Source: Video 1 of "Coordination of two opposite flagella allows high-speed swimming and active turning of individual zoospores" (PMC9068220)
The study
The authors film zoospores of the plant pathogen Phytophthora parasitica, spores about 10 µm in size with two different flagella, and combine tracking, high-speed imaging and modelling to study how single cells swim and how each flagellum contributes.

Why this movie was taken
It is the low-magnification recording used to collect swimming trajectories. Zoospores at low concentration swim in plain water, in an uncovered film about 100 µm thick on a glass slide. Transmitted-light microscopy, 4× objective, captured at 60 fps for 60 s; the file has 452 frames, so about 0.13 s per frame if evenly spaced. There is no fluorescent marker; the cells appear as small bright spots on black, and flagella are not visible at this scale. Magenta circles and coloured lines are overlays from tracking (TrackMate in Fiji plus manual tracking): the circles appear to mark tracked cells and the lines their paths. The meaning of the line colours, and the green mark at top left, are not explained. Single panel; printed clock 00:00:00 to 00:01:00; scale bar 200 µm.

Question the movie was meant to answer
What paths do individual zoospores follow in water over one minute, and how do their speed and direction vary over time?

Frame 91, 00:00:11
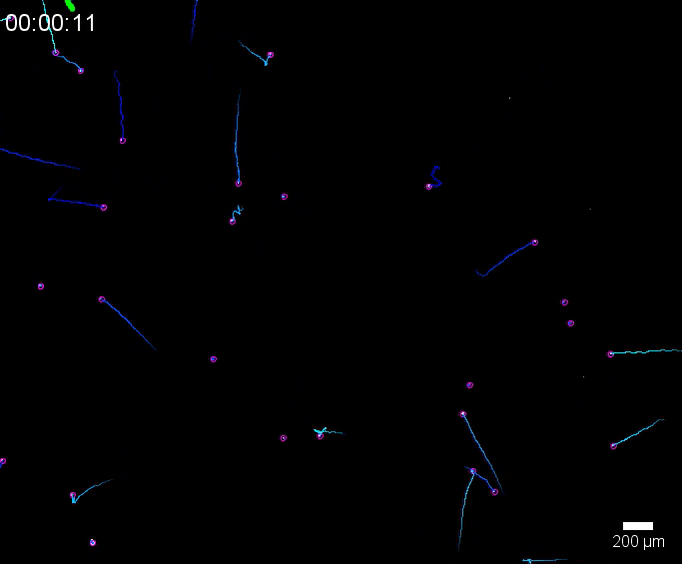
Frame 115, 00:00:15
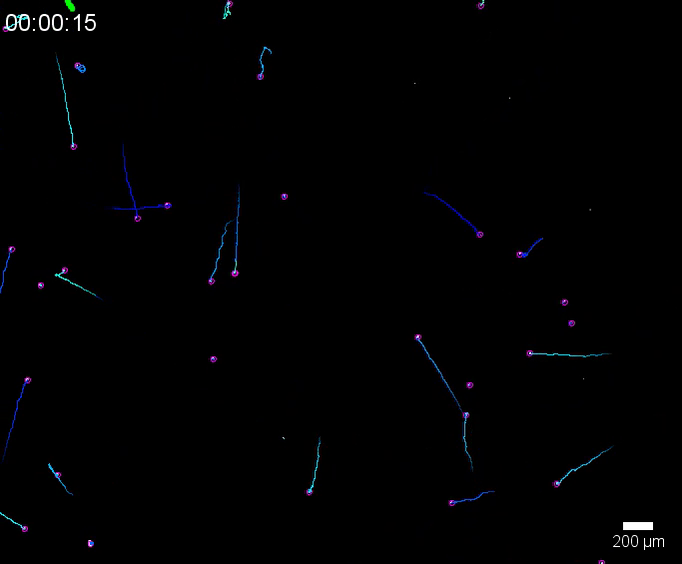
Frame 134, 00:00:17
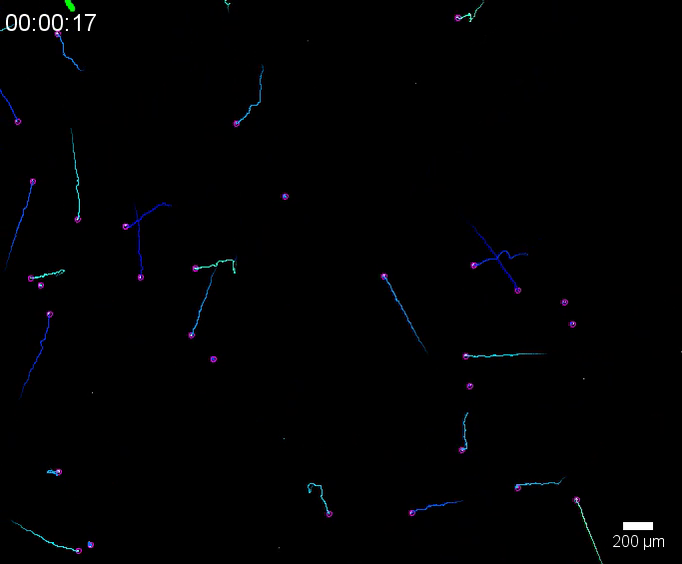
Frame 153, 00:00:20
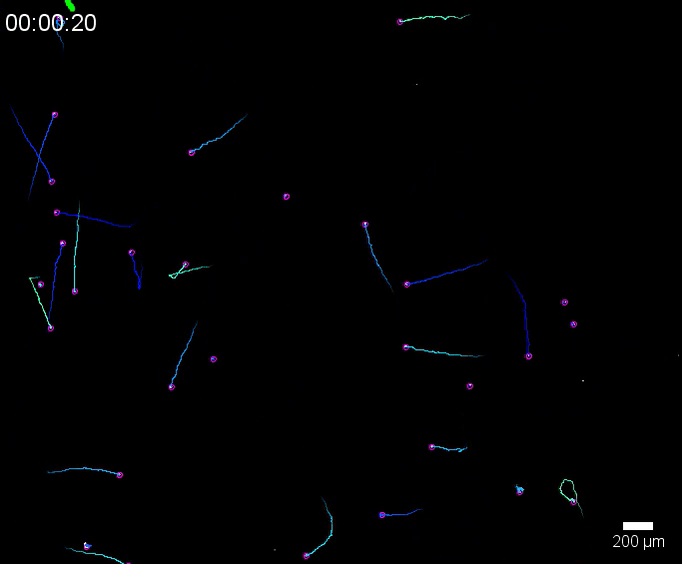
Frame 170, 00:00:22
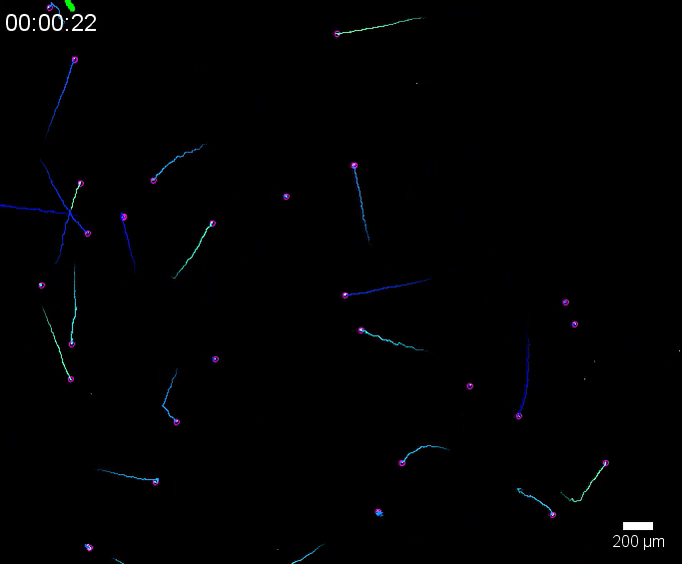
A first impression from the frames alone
Single zoospores seem to switch between a long-run mode and a turn-rich dwelling mode lasting about 8–20 s. Seen: the cell from the right edge covers roughly 2 mm in about 12 s (frames 78–170, about 160 µm/s). For about 21 s (170–331) it then shuffles, zigzags and wavers, with a net shift of only about 300 µm, before recovering to 130–145 µm/s. A cell left of centre likewise stays within about 120 µm for some 8 s (323–387), then runs straight. In the same period two other cells each run about 3.5 mm over 18–20 s with almost no turn. Inference: turns look clustered in time, so one run-and-turn process with a fixed turning rate may not describe these cells. A slower internal state, such as flagellar signalling, Ca2+ or energy supply, could set how often a zoospore turns. The notes treat these as isolated long stalls and do not propose a second time scale.

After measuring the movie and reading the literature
Zoospores turn in bursts between long runs
In one movie, zoospores alternate between long straight runs and bouts of repeated turning (8 of the 10 longest tracks have a bout of 8–23 s), but independent draws from a broad spread of intervals, close to what the source paper plots, give similar bouts, so a separate slow internal state is not shown.

What could not be tested comes first. There is one movie of swimming tracks, without depth, and most tracks are shorter than a minute. No replicate film, signalling measurement or power check supports any cause.

The first reader described the cells correctly. The cell entering from the right swims 1.95 mm in 12 s with almost no turn, makes 16 sharp turns in 21 s with a net shift of 301 µm, then straightens. Its tail changes colour as the bout begins, but one ring is followed through and the nearest other is about 250 µm away, so the tracker restarted on the same cell. A second cell stays within about 140 by 160 µm for 8.5 s, and two others run 3.7–4.0 mm nearly straight.

Among the 10 longest tracks, 8 have a turn-rich stretch of at least 8 s; cells that dwell stay in view, so this overstates the population. Across 41 segments, turns are more clustered than a constant rate per cell allows (Fano 1.61 against 0.71, 0 of 500 simulations as large). A two-state description fits best, but merging turns less than 2 s apart leaves a weak preference and unstable durations.

A separate slow state is not shown. A model whose quiet state never turns equals independent draws from two exponentials. Successive intervals or runs are not detectably correlated. Simulated cells in the same field, drawing independently from measured intervals, give similar 8 s clustering and bouts.

Several results go against that reading. This simulation turns too often (0.34 versus 0.28 per s) and slightly under-clusters at 4 s. Shuffling runs and stops within cells removes some structure at 2–4 s, though not at 6–10 s. An earlier renewal simulation and my rough copy of the authors' model both made too few long bouts, but both had turn rates that were too low. Short-range order is therefore likely, and weak longer memory is not excluded.

The source paper already plots two-exponential run times with a tail to 20 s and simulates from them, assuming run and stop times are uncorrelated. The passages read do not describe bouts or test that assumption. The authors' simulation movie also clusters beyond a constant rate, less than the cells (1.07 versus 1.64), from 14 of 27 usable dots. In four other Phytophthora species glutamate raises tumbling, which makes a variable rate plausible but is no evidence for spontaneous switching here.

Hot spots, neighbours and a common clock have no clear support. The air or glass surface remains untested. The finding is real but mostly ordinary: broad run times, already published, seen as dwelling bouts.

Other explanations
1. A genuine slow internal state (signalling, calcium, energy): about 20%. For: two-state AIC, bouts within single cells (8 of 10 long tracks), short-range order. A two-state simulation with turns in both states matched 8 and 12 s Fano in one version (p 0.60, 0.38) but not 4 s (p 0.01), and in another failed on turn rate and 4 s Fano; parameters were approximate in both. Against: no serial correlation. No signalling data exist here.
2. Fixed differences between cells: contribute, not sufficient (AIC 1643 and 1613 versus 1561; single cells change within a track). After merging close turns this distinction is weak.
3. Depth or the water/air interface in a film about 100 µm thick: about 15%, untested; the movie has no depth and rings hide focus. The paper itself attributes near-0° turns to failed out-of-plane movement near that interface.
4. Hot spots, neighbours or a common clock: no clear support. Other cells' turn rate near turns 0.317 versus 0.288 per s near all positions (no p computed); neighbour distance 412 versus 411 µm (p 0.45); no trend in time; a coarse map is uneven (0 to 0.42 per s) with few cells per square.
5. Identity swap: rejected for track 33; tracks 54, 61, 63 kept a constant tail colour.
6. Over-splitting of one manoeuvre into several turns: partly true.

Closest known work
PMC9068220 (source, opened): nearest. Same cells, two-exponential run times; no analysis of the order of turns or of bouts.
PMC11554144 (opened, passages read): four other Phytophthora species run and tumble, runs typically under a second; glutamate raises tumble frequency, a G-alpha mutant tumbles more, calcium is discussed. Same: turning rate can vary. Differs: chemical or genetic change, not spontaneous switching over seconds; its simulation uses one native rate, 0.42 tumbles/s.
PMC9683786 (opened, passages read): long single-cell records of two algae, three motility states with transition rates. Differs: organism and states; its method could decide the present question.
PMC12110710 (abstract only): two-state random walk for sperm search. PMC3072995 (abstract only): E. coli run times as a superposition of exponentials through signalling fluctuations.
Left as new: only the within-cell clustering measure and the weak 2–4 s order effect, from one movie.

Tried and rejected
Identity swap for track 33. Constant rate, static mixture, own-rate Poisson. Serial correlation of turn intervals and threshold runs: none found. Lower speed between turns in turn-rich windows: not significant (p 0.09, 15 segments). Clock, hot spots, neighbours: none clear. Merging close turns: weakens the effect. First renewal simulation mishandled partial first intervals and ignored the field edge; replaced by a check, whose turn rate is in turn too high. A check returned nothing. Video 3 tracking kept 14 of 27 dots. Not run: power of the memory tests, a rate-matched renewal simulation, depth, replicate films; no calls remained.

